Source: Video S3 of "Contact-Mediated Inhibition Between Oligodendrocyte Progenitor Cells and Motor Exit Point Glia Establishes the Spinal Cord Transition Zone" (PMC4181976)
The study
The authors use time-lapse imaging, photoconversion and laser ablation in living, anaesthetised zebrafish embryos to examine the glial cells on either side of the motor exit point, where motor axons leave the spinal cord.

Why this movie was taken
It is part of the fate-mapping of sox10+ cells along the nerve roots. A Tg(sox10:eos) embryo was exposed whole to UV at 48 hpf, turning existing Eos from green to red. Cells already expressing Eos then appear red, or orange to yellow if they also make new green Eos; cells that switch on expression later are green only. Spinning-disc confocal; the paper's comparable figures are lateral views, dorsal up, anterior left. Same field twice: left annotated, right unannotated. White dot: cell body of a motor root glial cell; white open circle: its processes. Magenta marks, seen later, are not explained. One frame per 5 min; the clock (h:min) runs 00:00 to 08:55, an excerpt of an 18-h recording (54 to 72 hpf). No scale bar.

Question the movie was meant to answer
How do green-only and photoconverted sox10+ cells behave along the nerve roots over time, in position, shape, number and processes?

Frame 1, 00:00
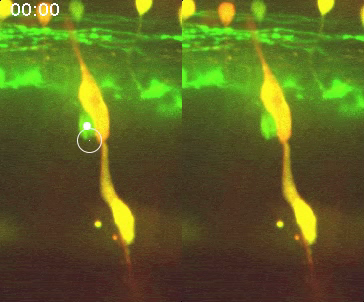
Along the zebrafish motor root, axons leave the ventral spinal cord through the motor exit point and run ventrally toward muscle, with glia ensheathing them. From other work, neural crest supplies the Schwann cells here, oligodendrocyte lineage cells normally stay inside the cord, and a separate class of motor exit point glia comes from ventral cord precursors that leave at about 50 hpf (PMC7886336). This movie probes whether glia with different histories share the root. Eos made before 48 hpf was photoconverted, so cells carrying it were already sox10+, whereas cells with only unconverted Eos switched the reporter on later.

At this point, at least six hours after conversion, two elongated cell bodies or tight clusters lie in a chain along the presumed nerve path, joined by a slender process. Both hold converted and new Eos, so they expressed sox10 early and still do. The upper group, which tapers dorsally alongside the cord, is probably the dorsal root ganglion, and the lower a Schwann cell, both crest-derived. Beside the upper group, just outside the ventral cord, sits the marked motor root glial cell, a small, compact body with only unconverted Eos and no long process yet resolved. It is therefore a late expresser, but its birthplace is not visible. Within the cord, longitudinal fibres and ventral cells also carry mainly unconverted Eos, so a cord origin would fit; late-expressing crest is the alternative.

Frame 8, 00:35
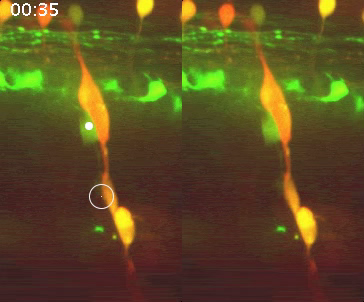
The motor root glial cell has begun extending along the nerve while its body stays beside the upper converted cells, just outside the cord. Its ventral process barely advances for about 20 minutes, then lengthens quickly: a faint, thin strand of unconverted Eos runs beside the link between the converted cells, and the authors' process mark is now about two cell-body lengths farther ventral, near the lower cell. Because the body does not follow, this is process outgrowth rather than migration, probably actin-driven exploration guided by the axons or by the converted glia already there. Contact and ensheathment are not resolved.

Within the ventral cord, a late-expressing cell posterior to the root sends a process along the cord toward the root, shortens it by 00:15-00:25, then re-extends it thinly while raising short dorsal spikes. Oligodendrocyte progenitors behave this way in other work, but no cell is seen crossing the exit point, so the marked cell's origin stays open. The converted cells keep their chain; their redder ratio coincides with dimming of unconverted Eos elsewhere, so it is probably imaging rather than lost expression.

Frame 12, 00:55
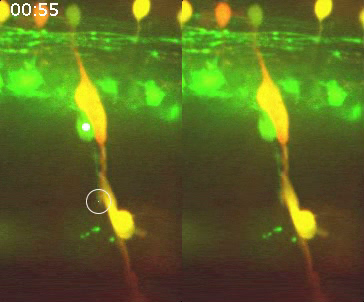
The motor root glial cell is now holding and probing its ventral process rather than steadily lengthening it. The authors' process mark steps back toward the body by 00:40, then regains the lost ground by 00:55 and ends only slightly farther ventral. The tip is faint, so the retreat may be partly uncertainty in placing the mark. The strand itself is clearer and runs beside the converted link, while the body stays just outside the cord. This fits a process that follows the nerve with repeated extension and withdrawal, probably through actin turnover.

The lower converted cell also explores: it pushes out a side process, longest near 00:45, largely withdraws it, then shows a short stub as its body rounds. In the ventral cord, the late-expressing cell withdraws its longitudinal and dorsal processes without leaving. No cell crosses the exit point.

The converted cells' return toward yellow coincides with brighter unconverted Eos and background everywhere, supporting an imaging cause for the earlier ratio change.

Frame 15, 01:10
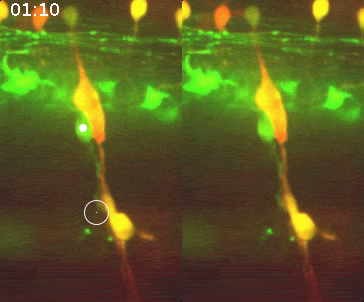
The motor root glial cell resumes elongating its process along the nerve after a pause. The authors' mark holds nearly still through 01:05, then moves ventrally by roughly a third to half a body length by 01:10. The strand of unconverted Eos is now easier to trace from the body to beside the lower converted cell. The body stays just outside the cord, so the cell is still reaching rather than migrating. The pause followed by a step fits intermittent exploration, probably with the axons or resident glia as substrate.

The lower converted cell re-extends its side process by 01:00 and keeps it through 01:10, so early expressers are also remodelling.

In the ventral cord anterior to the root, a large late-expressing cell replaces short dorsal spikes with one long, curved dorsal process and a shorter one pointing posteriorly along the cord, toward the root. The smaller late expresser posterior to the root stays compact and raises only a short side spike at 01:10. This resembles oligodendrocyte progenitor surveying, but both cells remain within the cord, leaving the marked cell's origin unresolved.

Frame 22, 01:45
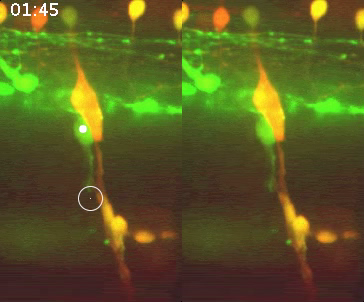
The motor root glial cell gives back some of its reach. Its ventral process shortens gradually until about 01:35, by roughly two-thirds of a cell-body length, then edges ventrally slightly by 01:45, so the advance at 01:10 was not sustained. The remaining strand becomes easier to trace, with a broader, perhaps branching end around 01:30-01:35, and a narrow gap now separates much of it from the converted link. The process is probably still exploring, without stable attachment there. The body stays put.

A late expresser's thin process runs along the ventral edge of the cord toward the root from 01:15, and by 01:25-01:35 it reaches the upper converted group just dorsal to the motor root glial cell, where a remnant stays through 01:45. Cord glia are probably surveying the exit point, although contact and the owner are not resolved.

The lower converted cell changes most abruptly. Its side process thins and lengthens by 01:40; five minutes later its body is smaller and two converted swellings lie along that route. Cytoplasm, or one cell of a cluster, may be moving out along the process; division or fragmentation is not excluded.

The late-expressing cell posterior to the root rounds up, then sends processes both ways and flattens along the cord axis. No cell crosses the exit point.

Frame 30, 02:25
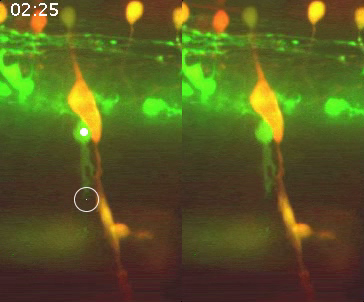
The motor root glial cell is remodelling its ventral process without gaining net length. The process shortens by about half a cell-body length by 01:50, then broadens and splits. By 02:05-02:10 it leans against the converted link, with a small swelling where they overlap. By 02:20 most of it has swung away and regained its earlier reach, and at 02:25 it is broad and looped, with a side branch toward the link. The cell is probably testing the nerve or its resident glia through transient contacts, although overlap in projection does not prove adhesion. Its body stays put and rounds slightly.

The lower converted cell's outer swelling fades, while the inner one stays connected and merges back toward the body by 02:10. A thin side process then re-extends and partly withdraws. This makes division or fragmentation, which I left open at 01:45, less likely than cytoplasm moving through a dynamic process.

In the cord, the posterior late-expressing cell raises dorsal processes, then rounds up again. No cell visibly crosses the exit point.

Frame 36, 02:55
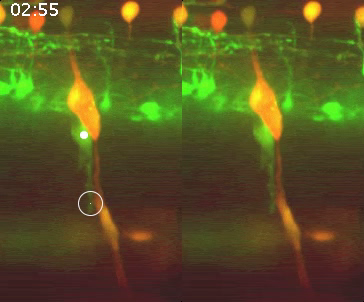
The motor root glial cell turns its broad, looped process into a slender one running closer to the converted glia. The loop closes as the process leans onto the converted link at 02:35, then the tip advances by over half a cell-body length by 02:40. It slips back, but by 02:55 the faint strand has regained that reach, slightly beyond the authors' mark. The body tapers into a broader, frayed process base without leaving its place, so this is still outgrowth, probably guided by the nerve or its resident glia.

In the lower converted cell, the bulge beside the shaft shrinks from 02:45 as the outer swelling brightens, and no connection is resolved by 02:55. Cytoplasm is probably moving outward again, but a slight focus change may hide a thread, and separation is possible.

In the anterior cord, two joined late-expressing bodies part (neighbours or daughters) and one leaves view; the other raises dorsal processes, as does a cell just posterior to the root. None visibly exits.

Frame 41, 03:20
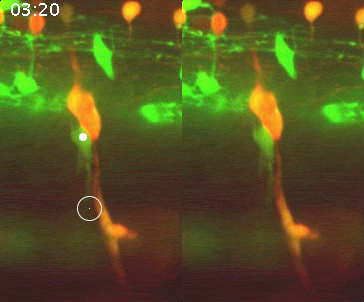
A late-expressing cell in the cord, just posterior to the root, migrates dorsally, away from the exit point. Its body suddenly looks larger at 03:00, probably as cytoplasm or the soma comes in from another depth. It then lingers below its dorsal process until 03:10. The process thickens by 03:15, and by 03:20 the body has moved up into the level of the longitudinal fibres as a spindle with a short tail. A leading process followed by a rapid shift of the soma fits a migrating oligodendrocyte progenitor, though its identity is inferred. As it passes, the upper converted group's tapered dorsal end turns blunt at 03:10-03:20, leaving a thin strand; shape change and a shift in depth are both possible.

The motor root glial cell's body stays outside the cord but has slid ventrally along the converted group by about a third of its length since the start. Its process advances until 03:05, loses that gain by 03:10 and only partly recovers it, becoming faint and frayed, so it is still probing without durable attachment.

The lower converted cell sends out a stub that meets the outer swelling by about 03:05-03:10. Material then draws back into a bulge beside the shaft, making the separation considered at 02:55 less likely and favouring cytoplasm shuttling through a thin process.

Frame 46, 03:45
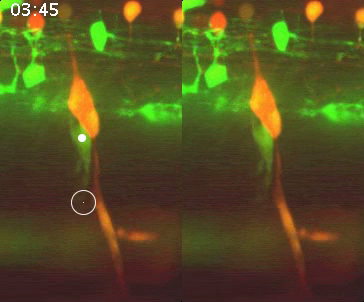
Late-expressing cells in the cord keep surveying and moving, but none visibly exits. The cell that moved dorsally withdraws its tail and rounds up by 03:25, then rises slightly and puts out a short posterior process by 03:40, as if finishing one migratory step. Anterior to the root, another thickens its dorsal process by 03:35 and its soma shifts up beneath it by 03:40. This repeats the leading-process-then-soma sequence and supports, without proving, oligodendrocyte progenitor identity. A ventral cell posterior to the root points a thin, forked process anteriorly between 03:30 and 03:45. It stops short of the upper converted group: at 03:40 a separate bright spot of unconverted Eos sits on the group's edge with a dark gap between them, and it is gone by 03:45, so contact is not shown.

The motor root glial cell's body stays put while its frayed process holds its reach until 03:35, then loses about a third of a body length, so it still lacks stable attachment.

The lower converted cell keeps its bulge beside the shaft through 03:40. By 03:45 the bulge has left the shaft and an elongated swelling lies farther out, with a small knob at its inner end, probably another rapid outward surge of cytoplasm.

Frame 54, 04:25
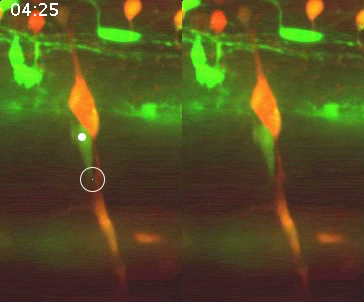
The motor root glial cell pulls its process back and gathers it against the nerve. The frayed branches consolidate into one tapered strand closer to the converted link. The reach holds until 04:05, shortens sharply by 04:10, recovers slightly and slips again by 04:25. The body stays outside the cord, so this is probably branch pruning, without proven contact.

In the cord, the late expresser that had moved dorsally flattens along the longitudinal fibres by 04:00, then raises a long dorsal process. Anterior to the root, a ventral cell meets its neighbour by 04:00; after their outlines merge, one body has climbed dorsally along a process by 04:25, while the other grows short ventral spikes. This again resembles oligodendrocyte progenitor migration, and none visibly exits.

The lower converted cell bridges to the outer swelling at 03:50, but the swelling then drifts farther out, with no link visible by 04:25, while a faint anterior process appears. Separation is now more plausible than my earlier notes allowed, though an unresolved thread could remain.

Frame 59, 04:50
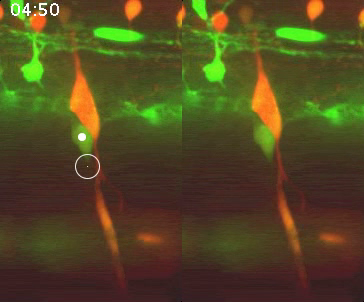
The motor root glial cell gives up more of its reach. Its ventral process holds, or lengthens slightly, until 04:40, then shortens by more than half a body length by 04:50, while its body becomes compact without moving from beside the upper converted group. Cytoplasm is probably being drawn back into the soma, either as retraction after exploration or as rounding before division; this frame alone does not decide.

In the anterior cord, the upper late expresser stretches its tie to its neighbour and is free by 04:40, then climbs past the longitudinal fibres. The remaining cell trims its ventral spikes and by 04:50 hangs from a branched dorsal process. Further posterior, the flat cell loses its dorsal process by 04:45, while the ventral cell's thin process now reaches the converted group's edge in projection at 04:40-04:50. None visibly exits.

The lower converted cell appears linked to the outer swelling by a thin thread around 04:40-04:45, weakening the separation I favoured at 04:25. Its faint anterior process disappears as a thin posterior branch grows from the converted link.

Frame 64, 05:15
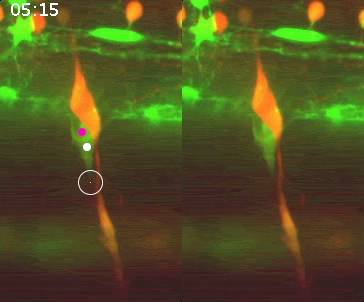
The motor root glial cell has probably divided. It withdraws its remaining process and rounds into a compact, brighter body by 04:55-05:00, and at 05:00 the authors add a second, magenta mark beside the white dot. It then elongates along the nerve, and by 05:15 a frayed dorsal part hugs the upper converted group, a dimmer zone has opened within the body, and a tapered ventral part re-extends a process. Rounding followed by respreading within about 15 minutes fits mitosis, and the magenta mark probably denotes the second daughter, but chromosomes and a clean cleft are not visible. From other work, motor exit point glia divide about twice per nerve between 48 and 72 hpf (PMC7886336).

In the anterior cord, the late expresser hauls its soma up its dorsal process within about 15 minutes, leaves a knobbed tail that thins, then spreads into a star with fine ventral processes. Posterior to the root, the ventral cell's process runs close to the converted group's edge at 05:05-05:15. None visibly exits.

The posterior branch on the converted link stays traceable through 05:05, thins at 05:10 and by 05:15 has broken from view, leaving a tip fragment. The outer swelling dims and blurs from 05:05 without a matching gain in the lower converted cell, so clearance or a move out of focus is at least as likely as returning cytoplasm.

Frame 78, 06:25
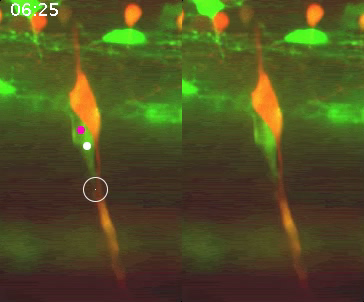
The two presumed motor root glial daughters settle side by side on the nerve and resume probing, which supports the division inferred at 05:15. A dimmer zone edged by a bright anterior rim now sets the magenta-marked part apart from the tapered one, though it could be a nucleus rather than a boundary. Both marked bodies stay beside the upper converted group. The ventral process shortens by 05:25, regains its reach by 05:40, then lengthens slightly and tapers onto the converted link by 06:25. The anterior part keeps a thin strand running up the group's edge to the ventral cord. An anterior cord cell's longitudinal process reaches nearly the same place at 05:40-06:00, so cord and root glia may meet there, but contact is unresolved.

In the anterior cord, the star-shaped late expresser pushes a thick, forked process ventrally by 05:40, withdraws it by 05:50, and moves its soma dorsally to the edge of view by 06:00. The flat cell on the longitudinal fibres shortens and thickens by 06:25. The ventral posterior cell frays and narrows its anterior process, which a faint arc links to the converted group's posterior edge at 05:25-05:35, then dims, perhaps by leaving focus. None visibly exits.

The lower converted cell broadens around 05:40, then slims along the nerve. The detached branch fragment disappears by about 05:40, through clearance or a depth change.

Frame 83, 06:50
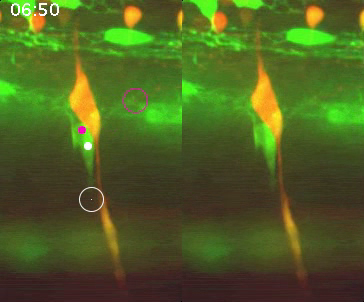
The second presumed daughter may have begun sending out its own process while both daughters keep their bodies on the nerve. An unexplained open magenta mark, which by analogy with the white one should follow that daughter's process, appears at the posterior edge of the upper converted group at 06:45. By 06:50 it lies roughly a daughter-body length farther, posterodorsally, near the ventral cord edge. The tissue there holds only faint unconverted Eos and no continuous strand, so the authors' mark, not a resolved process, carries this reading. A faint arc had already linked this edge to the ventral cord cell's process at 05:25-05:35, so a cord cell is an alternative owner. The path probably runs behind the converted cells, and entry into the cord is not shown.

The ventral process slips back at 06:35, then advances modestly and sits slightly off the converted link. A notch at the ventral edge now also separates a blunt anterior lobe from the tapered one, strengthening the case for two cells.

In the cord, the flat late expresser lengthens posteriorly along the longitudinal fibres. The lower converted cell holds its shape. Its yellower ratio, like the upper group's, accompanies brighter unconverted Eos in several places and is probably imaging.

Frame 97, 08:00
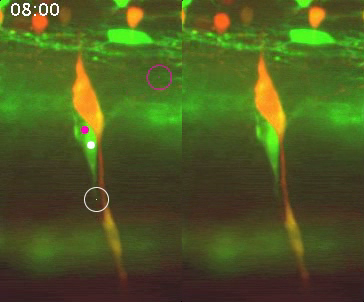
The two presumed daughters stay beside the upper converted group and keep probing, with their processes out of step. The ventral process retracts by 07:00, then lengthens until 07:30-07:40, when a faint strand reaches alongside the lower converted cell. By 08:00 it has slipped back to its starting reach. The posterodorsal process is long at 07:00, drawn back near the converted group at 07:30-07:40 and extended again by 08:00. The authors' mark no longer carries it alone: a thin arc leaves the group's posterior edge at 06:55-07:20 and again by 08:00, and around 07:05-07:15 a fainter thread continues toward the mark. The arc merges in projection with the ventral cord cell, so its owner and entry into the cord stay unproven. The alternation spans barely two cycles and may be chance; shared guidance or coupling is only a guess. The darker gap and notch setting off the anterior lobe persist, again favouring two cells.

The lower converted cell shows a thin posterior side process around 07:00 that is gone by 07:25. The upper group thickens the base of its dorsal process. In the ventral cord, the anterior late expresser leaves a curled process at 07:25, then fades, probably by moving out of focus; none visibly exits.

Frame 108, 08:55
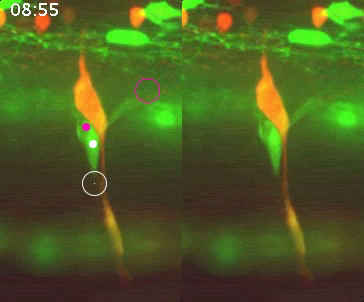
The two presumed motor root glial daughters hold their place on the nerve while both processes turn over. The ventral process loses nearly half its reach by 08:20, recovers partly by 08:30 and ends short and tapered. The posterodorsal process lengthens through 08:35-08:45, where its mark meets the edge of view, then loses about a third of its marked reach by 08:55. From about 08:10 a fine thread of unconverted Eos can be followed from the arc up to the mark, so the process is now resolved beyond the ventral cord cells, toward the longitudinal fibres. As it shortens, the arc leaving the converted group becomes a broader strand, probably as cytoplasm gathers in it. Its root still lies behind the converted cells, so a neighbouring cord cell could own it, and whether it runs inside the cord or along its surface is unproven.

In the cord, a late expresser spreads into view dorsal to the longitudinal fibres by 08:45-08:55, and a fine process dangles ventrally from the fibres, then fades. None visibly exits.

Overall, the converted chain stays in place while remodelling processes, whereas the late-expressing glial cell probes and probably divides beside it, its origin unresolved in this excerpt.

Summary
Along this motor root, cells that expressed sox10 before 48 hpf form a stable chain just outside the cord: an upper group, probably the dorsal root ganglion, and a lower cell, probably a Schwann cell. The motor root glial cell carries only unconverted Eos and sits beside the upper group throughout (00:00-08:55), sliding ventrally by about a third of its body length by 03:20. From about 00:35 it repeatedly extends and withdraws a ventral process along the nerve, which looks like guided exploration without lasting attachment. It retracts and rounds up by 04:55-05:00, then respreads by 05:15 as two marked bodies, probably after division. Both stay in place. One keeps the ventral process, while the other may own a posterodorsal process marked from 06:45 and traceable as a fine thread from about 08:10, though its root is hidden behind the converted cells. The lower converted cell appears to move material into and out of a side process between 01:45 and 05:00, then lies slim along the nerve. In the cord, late expressers, probably oligodendrocyte progenitors, survey, reach toward the root (01:25, 04:40) and migrate dorsally (03:20, 04:25), but none visibly exits.

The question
The movie answers partly. Converted cells keep their positions, with no clear change in number, while remodelling shape and side processes (compare 00:00, 01:45, 03:45 and 08:55). The green-only glial cell also nearly holds its position, but changes from compact to tapered, turns over its ventral process (01:45, 03:45) and probably becomes two cells (04:55-05:15, with a dimmer zone between the lobes from then on). Chromosomes and a clean cleft are not resolved. The posterodorsal process at 08:55 has no proven owner. Eos history shows late expression, not birthplace: no cell is seen leaving the cord, so this excerpt leaves a cord or late-crest origin open. Other work traces motor exit point glia to ventral cord precursors that exit at about 50 hpf, before this movie starts, and then divide on the nerve (PMC7886336). One root and half the recording limit generality.

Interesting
1. Cord late expressers send thin processes to the root: one along the ventral cord edge reaches the converted group just above the glial cell (01:25-01:35), another reaches its posterior edge (04:40), and neither cell exits. Other work reports that motor exit point glia repel oligodendrocyte progenitors on contact and that ablating them lets progenitors leave (PMC6190867). Whether these two touched the glial cell is unresolved, so confidence is low. Label the two populations separately and compare how fast processes withdraw after contact and without it.

2. The lower converted cell fills and empties a swelling on a side process (01:45-05:00) and ends slimmer. It may be relocating cytoplasm, since the cell often loses signal as the swelling gains it. When the swelling finally fades (05:05-05:30), however, the cell regains less than a quarter of what is lost, so fragmentation, a second cell or a move out of focus is possible. Confidence is moderate for remodelling, low for transport. Mosaic membrane and nuclear labels in full z-stacks would distinguish these.

3. Converted cells and dorsal neurons are redder at 03:45 than at 00:00, while cord late expressers remain bright. The upper group and neurons mostly stay so, but the lower cell turns partly yellow again by 08:55. New Eos synthesis may fall in early expressers, but bleaching, channel drift or the upper group's saturated signal could do this. Confidence is low. Compare unimaged siblings at both ages and measure sox10 transcripts.

